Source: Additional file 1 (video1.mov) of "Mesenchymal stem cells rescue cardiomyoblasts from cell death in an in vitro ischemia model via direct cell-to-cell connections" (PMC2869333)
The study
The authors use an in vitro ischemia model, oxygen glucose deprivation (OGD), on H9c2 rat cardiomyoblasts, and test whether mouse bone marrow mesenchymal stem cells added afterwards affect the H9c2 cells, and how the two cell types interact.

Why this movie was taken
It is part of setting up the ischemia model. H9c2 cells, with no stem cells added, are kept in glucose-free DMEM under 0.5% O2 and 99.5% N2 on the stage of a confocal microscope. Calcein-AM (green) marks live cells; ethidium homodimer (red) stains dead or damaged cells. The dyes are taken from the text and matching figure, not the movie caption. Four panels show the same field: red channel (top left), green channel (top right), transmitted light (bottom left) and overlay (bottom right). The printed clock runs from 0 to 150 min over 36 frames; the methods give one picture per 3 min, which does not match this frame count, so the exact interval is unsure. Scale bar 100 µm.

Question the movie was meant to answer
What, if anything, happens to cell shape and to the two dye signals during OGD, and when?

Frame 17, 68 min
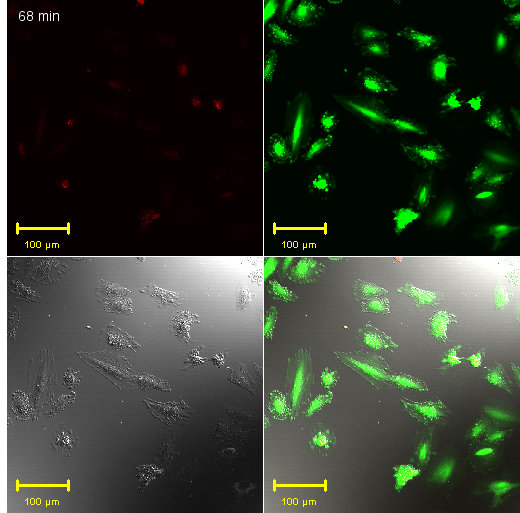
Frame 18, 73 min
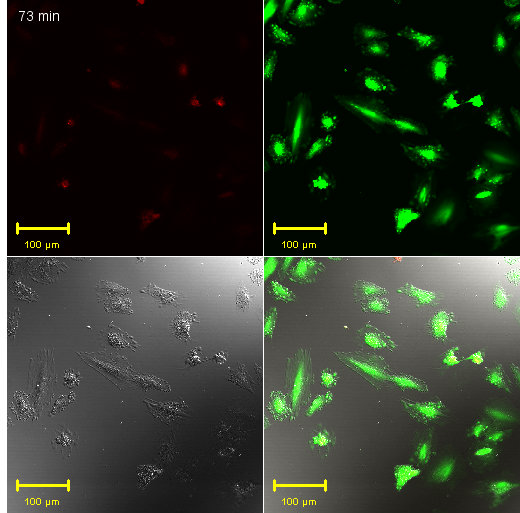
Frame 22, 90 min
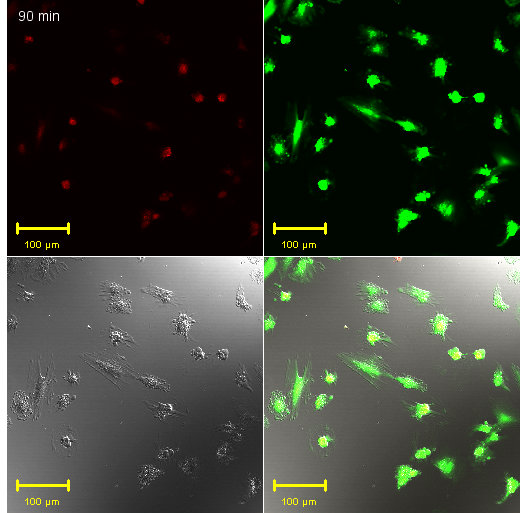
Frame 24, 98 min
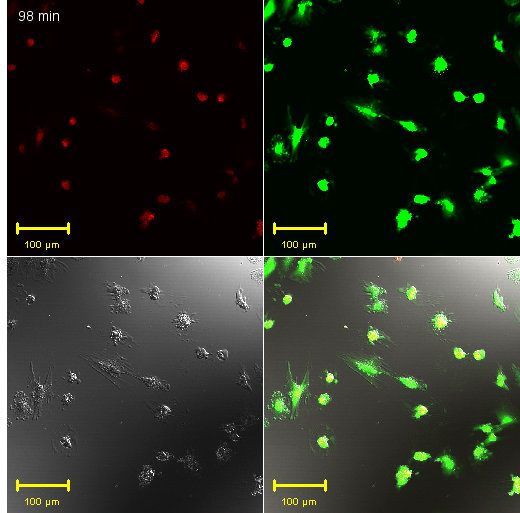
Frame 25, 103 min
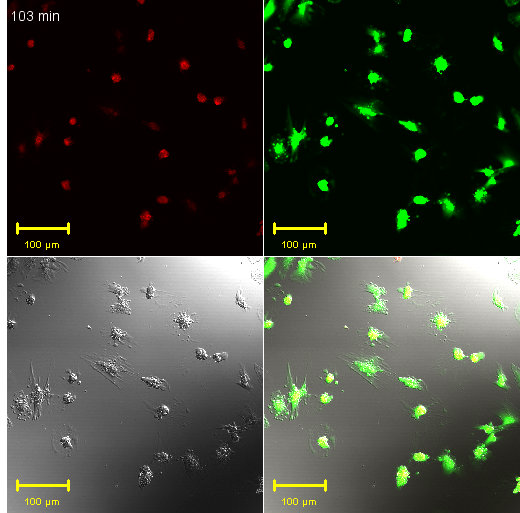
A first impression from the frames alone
Calcein-filled intercellular bridges form by retraction with no stem cells present. Seen: as the paired broad cells shrink, a thin calcein-filled strand is left between them and persists for most of the rest of the run while the bodies separate slightly and then draw together. The linked spindles also show a narrowing calcein-filled bridge before it is lost at about 103 min. Inference: these may be retraction fibres, residual cytokinetic bridges or nanotube-like links formed by dislodgement, and at least one may bear tension. This matters because the study asks how added stem cells interact with H9c2 cells: OGD collapse alone can produce tubular connections. Calcein in a strand does not prove the two cytoplasms are continuous.

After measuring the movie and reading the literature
A few touching cells stay tethered while rounding
When rat heart-muscle-precursor cells starved of oxygen and sugar shrink and round up, 2 of 18 pairs of touching neighbours in one movie are seen to draw out a thin dye-bearing thread, with no stem cells present; one thread parts and the other cannot be followed throughout.

Not tested, and not testable here: whether the strands are open, bear tension, or are caused by OGD. There is no movie of H9c2 cells alone without OGD, and the other three all contain stem cells.

The first reader saw thin calcein strands between two pairs of collapsing H9c2 cells. Both strands are there, but they are few. Of 18 touching pairs before collapse, 2 draw out a clear strand, 5 part without one, 2 are doubtful, 7 stay bunched or joined by an unresolvable neck, and 2 cannot be scored (tally by eye). The 5 that parted had short contact borders (4-11 px against 22 and 38), so broad contact may matter, but 2 strands cannot show that.

Right of centre, two broad cells touch from the first frame. Around frame 17 they contract and leave a thin strand, in calcein and transmitted light. Their centres part to 50 um, then close to about 29 um, with negligible drift. That the strand persists is not shown: in frames 22-24 the joining signal is 10-14 against a background of 7, overlapping unlinked neighbours, and the late neck lies in compression noise.

The spindles also start in contact. Their bridge thins and reaches background at frame 25, clock 103 min, as reported. The right body then jumps 11 um, far above the median step. It was rounding along the same axis, and fibres remain on the glass, so loss of its last rear adhesion would look the same. In the first pair the bodies move 29-42 degrees off the strand, and other cells shift by similar amounts. Tension is not shown.

The simplest account is retraction of cells that already touched, with part of the contact drawn into fibres or a short tether. Isolated cells leave similar fibres. Open nanotube, division bridge and two abutting fibres cannot be separated at 1.9 um per pixel.

I looked at all six figures. Only Figure 1A shows this experiment, and it prints the pair at 75 min without comment. The paper reports nanotubes only between H9c2 and stem cells; its own example forms as touching cells part. The nearest paper opened, PMC5833423, credits H9c2 nanotubes to 2010; dislodgement is a recognised formation mode, and retracting apoptotic cells leave tracks. What remains is a modest caution from two events in one field: count strands without stem cells first.

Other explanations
1) Open membrane nanotube formed by dislodgement: 10%. For: same geometry as the authors' own 'nanotube'; H9c2 nanotubes are stated to exist. Against: signal near background mid-strand, no transfer measurable in saturated green, red already rising in the pair at f17 (98th percentile 20 to 78; calcein bleed-through not excluded). 2) Residual cytokinetic bridge: 7%. For: cells side by side. Against: no division seen, broad contact from the start, no midbody resolved. 3) Compression or saturation artefact alone: 3%. Against: seen in transmitted light at f17-20 and faintly in the published 75-min panel; not excluded for f21-24 and the late neck.

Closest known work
Nearest: PMC5833423 (opened), which states that its group reported membrane nanotubes in H9c2 cells in 2010 and finds nanotube number between cardiomyocytes and myofibroblasts nearly identical with or without hypoxia; it is not about collapse during OGD. PMC2869333 (opened): the source; H9c2-MSC nanotubes after OGD; differs by cell pair and time. PMC13237313 (opened): review; cell dislodgement is one of two main formation modes, with hypoxia and nutrient deprivation among inducers. PMC12528690 (opened): retracting apoptotic cells leave actin-rich tracks on the substrate; no neighbour-to-neighbour strand found in passages read. PMC9256725 (opened): OGD boosts astrocyte-pericyte nanotubes. PMC4572865 (opened): early-apoptotic PC12 cells form nanotubes with healthy cells. PMC4490561 (abstract only): beaded strings from apoptotic monocytes. Left as new: only the setting, 2 strands between H9c2 cells during OGD collapse.

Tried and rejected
Drift as cause of the approach: rejected. Strands as a general outcome of contact: not supported, 2 of 18 clear, 5 of 18 parted without one. Tension from direction of motion: not supported. Recoil after the spindle break: confounded. One continuous strand in f21-24: not shown. Calcein transfer: not measurable, saturated. New formation from separate cells: rejected for both pairs. Searches on tethers between rounding or separating cells: no direct match.

